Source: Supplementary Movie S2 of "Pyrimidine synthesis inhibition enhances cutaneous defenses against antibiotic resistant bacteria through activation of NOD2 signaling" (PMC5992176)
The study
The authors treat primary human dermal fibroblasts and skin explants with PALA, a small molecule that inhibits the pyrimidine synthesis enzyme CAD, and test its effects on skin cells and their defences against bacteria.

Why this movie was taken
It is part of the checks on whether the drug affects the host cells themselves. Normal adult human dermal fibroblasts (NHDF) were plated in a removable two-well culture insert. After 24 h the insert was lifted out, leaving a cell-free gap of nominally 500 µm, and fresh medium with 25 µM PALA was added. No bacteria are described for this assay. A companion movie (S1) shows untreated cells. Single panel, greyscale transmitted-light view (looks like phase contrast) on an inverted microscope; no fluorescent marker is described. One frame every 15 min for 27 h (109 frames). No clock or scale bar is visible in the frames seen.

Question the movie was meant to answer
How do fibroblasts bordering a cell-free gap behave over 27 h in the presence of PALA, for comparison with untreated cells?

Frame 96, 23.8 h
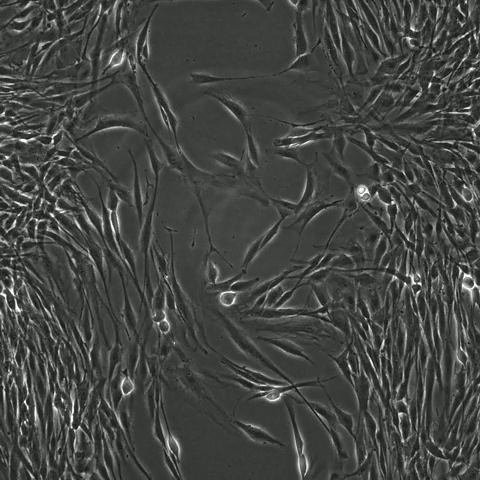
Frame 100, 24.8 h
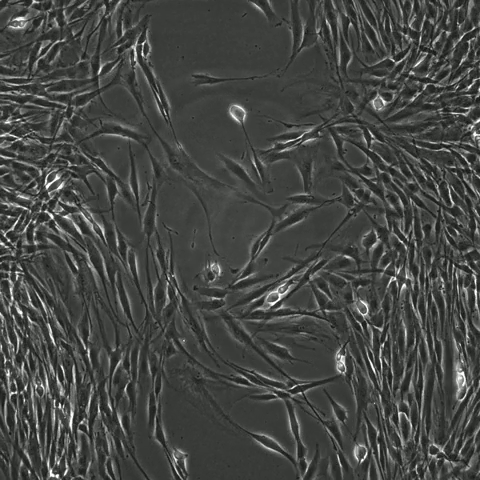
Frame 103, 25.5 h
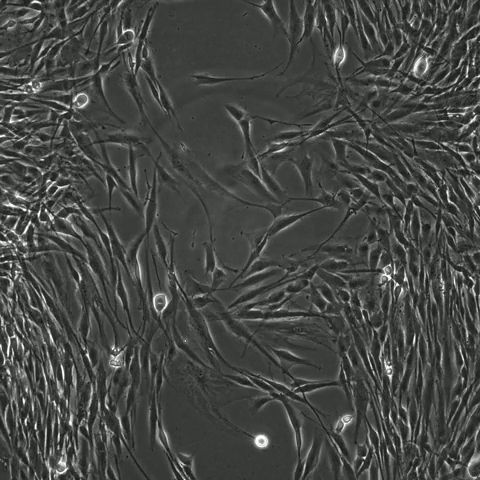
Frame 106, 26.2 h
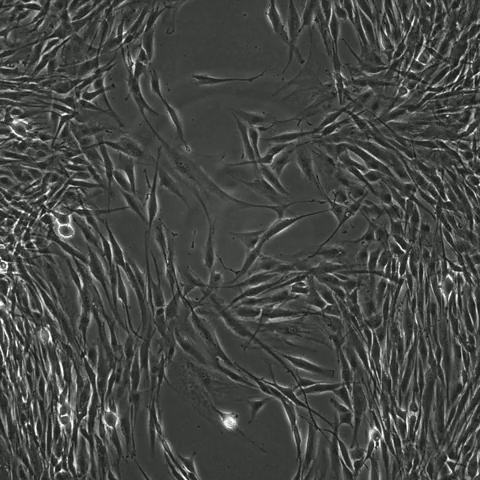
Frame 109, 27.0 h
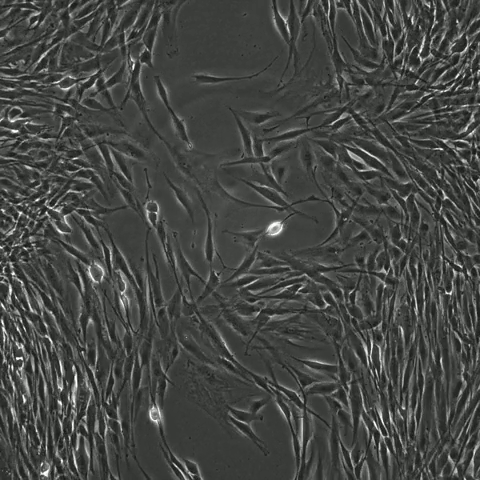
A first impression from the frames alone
A rounded, probably mitotic fibroblast is carried tens of micrometres along its own tether. Between 25.5 and 26.0 h the sphere shifts by roughly 70 to 80 µm (scaled from the nominal 500 µm gap) toward the broad flat cell, leaving a strand behind. It barely moves by 26.2 h and is replaced by two spread bodies by 26.8 h. Most mitotic cells here divide where they round. A fast shift that then stops looks like recoil along a tensioned retraction fibre after the opposite attachment fails. If so, fibre tension can reposition a dividing cell and decide where its daughters settle, faster than interphase crawling in this movie.

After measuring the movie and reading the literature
One dividing fibroblast slides back beside its neighbour
One skin fibroblast, out of 18 rounded gap cells that could be followed in this movie, slid about 85-95 micrometres (nominal scale) back along a thin thread to a flat neighbour after rounding up, and divided there.

What is untested comes first: no measurement here shows tension, recoil, or which cell owns the tether. A general rule is also not supported. Of rounded gap cells followed for two or more frames, 2 of 18 in the PALA movie and 1 of 22 in the untreated movie moved 15 pixels or more, and only one made a straight slide along a thread.

That one case is real. A spindle-shaped fibroblast had crawled down and right for hours with its rear touching a broad flat neighbour, whose edge lengthened behind it (frames 87-102). It rounded between frames 102 and 103. The sphere then moved 12.3, 21.2 and 3.5 pixels in successive 15-min intervals, within 6 degrees of one heading, 37 pixels in all. On the nominal 500 um gap this is about 85-95 um. It stopped at the neighbour's edge and had divided by frame 107. Drift is under one pixel per frame.

Two threads are visible. The strand left behind keeps its far end fixed in frames 104-108 and a daughter re-spreads along it. The thread ahead shortens: sphere-to-neighbour-nucleus distance falls from 90 to 54 pixels, while the nucleus moves about 3. A swapped cell or loose drift is therefore unlikely, and a pull through the remaining link is the best inference.

The reader's recoil story is only partly supported. The second step is larger than the first, and the opposite strand stays anchored at its far end. Nor is the tether clearly the cell's 'own': it may belong to the neighbour. Phase contrast every 15 minutes cannot decide.

Other cells argue against a rule. A sphere on a neighbour's process in S1 moved 1 pixel; one touching thin processes in S2 moved 3.6; one with a long rear thread moved 7.4 while the thread vanished. A second S2 cell also ended beside a flat cell, but it changed direction sharply and its net shift from first rounding is about 20 pixels, so it is a loose parallel, not a repeat. S1's largest shift is 16 pixels. With one movie per condition nothing can be said about PALA.

The source paper reports closure, viability and growth only. Retraction fibres as anchors and as memory for daughters are known (PMC7614879), as is stronger mitotic adhesion to neighbours (PMC10104879). What remains is one unusually long translocation of a rounded cell, of modest interest unless minute-scale, membrane-labelled imaging shows more.

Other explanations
1. Different cell or a sphere landing from the medium: about 2%.
2. Loose drift: about 3%; constant heading, attached thread, drift under 1 px.
3. Single elastic recoil after one attachment failed: about 15%; second step larger than first, forward strand persists, but 15-min sampling cannot exclude it.
4. Neighbour reels in its own process: about 35%. For: its granular tip extended behind the migrating cell in 87-102 and retreats in 103-106. Against: ownership of the thin part is unresolved and its nucleus moves only about 3 px.
5. Shortening of the sphere's own trailing process: about 35%; equally compatible with the pixels.
6. Ordinary asymmetric rounding into the better-attached end: fits the shift between 102 and 103 and the teardrop shape in other cells, but not 37 px after the body was already round.
7. PALA effect: untested; the paper reports no effect on viability, growth or closure.

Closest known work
Nearest paper opened: PMC7614879 (passages). Retraction fibres persist through mitosis, guide the spindle and let daughters re-fill the mother's footprint; Ras-driven contractility severs them and daughters leave the footprint. Same: fibres as anchors and memory; the daughter re-spreading here is that known effect. Differs: MCF10A epithelial cells; passages read do not describe a rounded cell travelling tens of micrometres along a link to a neighbour.
PMC10104879 (passages): mitotic cells weaken matrix adhesion and strengthen adhesion to neighbours. Makes a winning neighbour link plausible; force spectroscopy, no translocation in passages read.
Abstract openings only, not opened: PMC10165398, PMC7521479 (rounding, retraction fibres), PMC10553821 (fast dispersal after division), PMC5988567 (tension between colliding cells).
What is left as new: only the size and direction of translocation while rounded, in one cell. Ten title/abstract searches of open papers found no direct match; this is weak evidence of absence.

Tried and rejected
Repeat claim narrowed: the second S2 case (frames 25-28) moves (303.9,55.3), (324.4,62.3), (320.2,42.3), (314.1,38.1): first towards its rear, then a turn of more than 80 degrees to a flat cell. Net from first rounding is only about 20 px, although the tracker, starting at 26, gives 26 px. It is not a straight slide along one tether.
Drift and duplicate frames rejected. S1 frames 11-12 is a switch between two rounded cells; S1 83-84 is in the crowded monolayer with no clear moving sphere. S2 86-88, two spheres, hardly move. Dark-body segmentation for crawling speed failed by picking up neighbours and was not used.
Not run: crawling speed of other cells; a blinded count of tethered against untethered spheres (membranes not resolved in crowded areas).

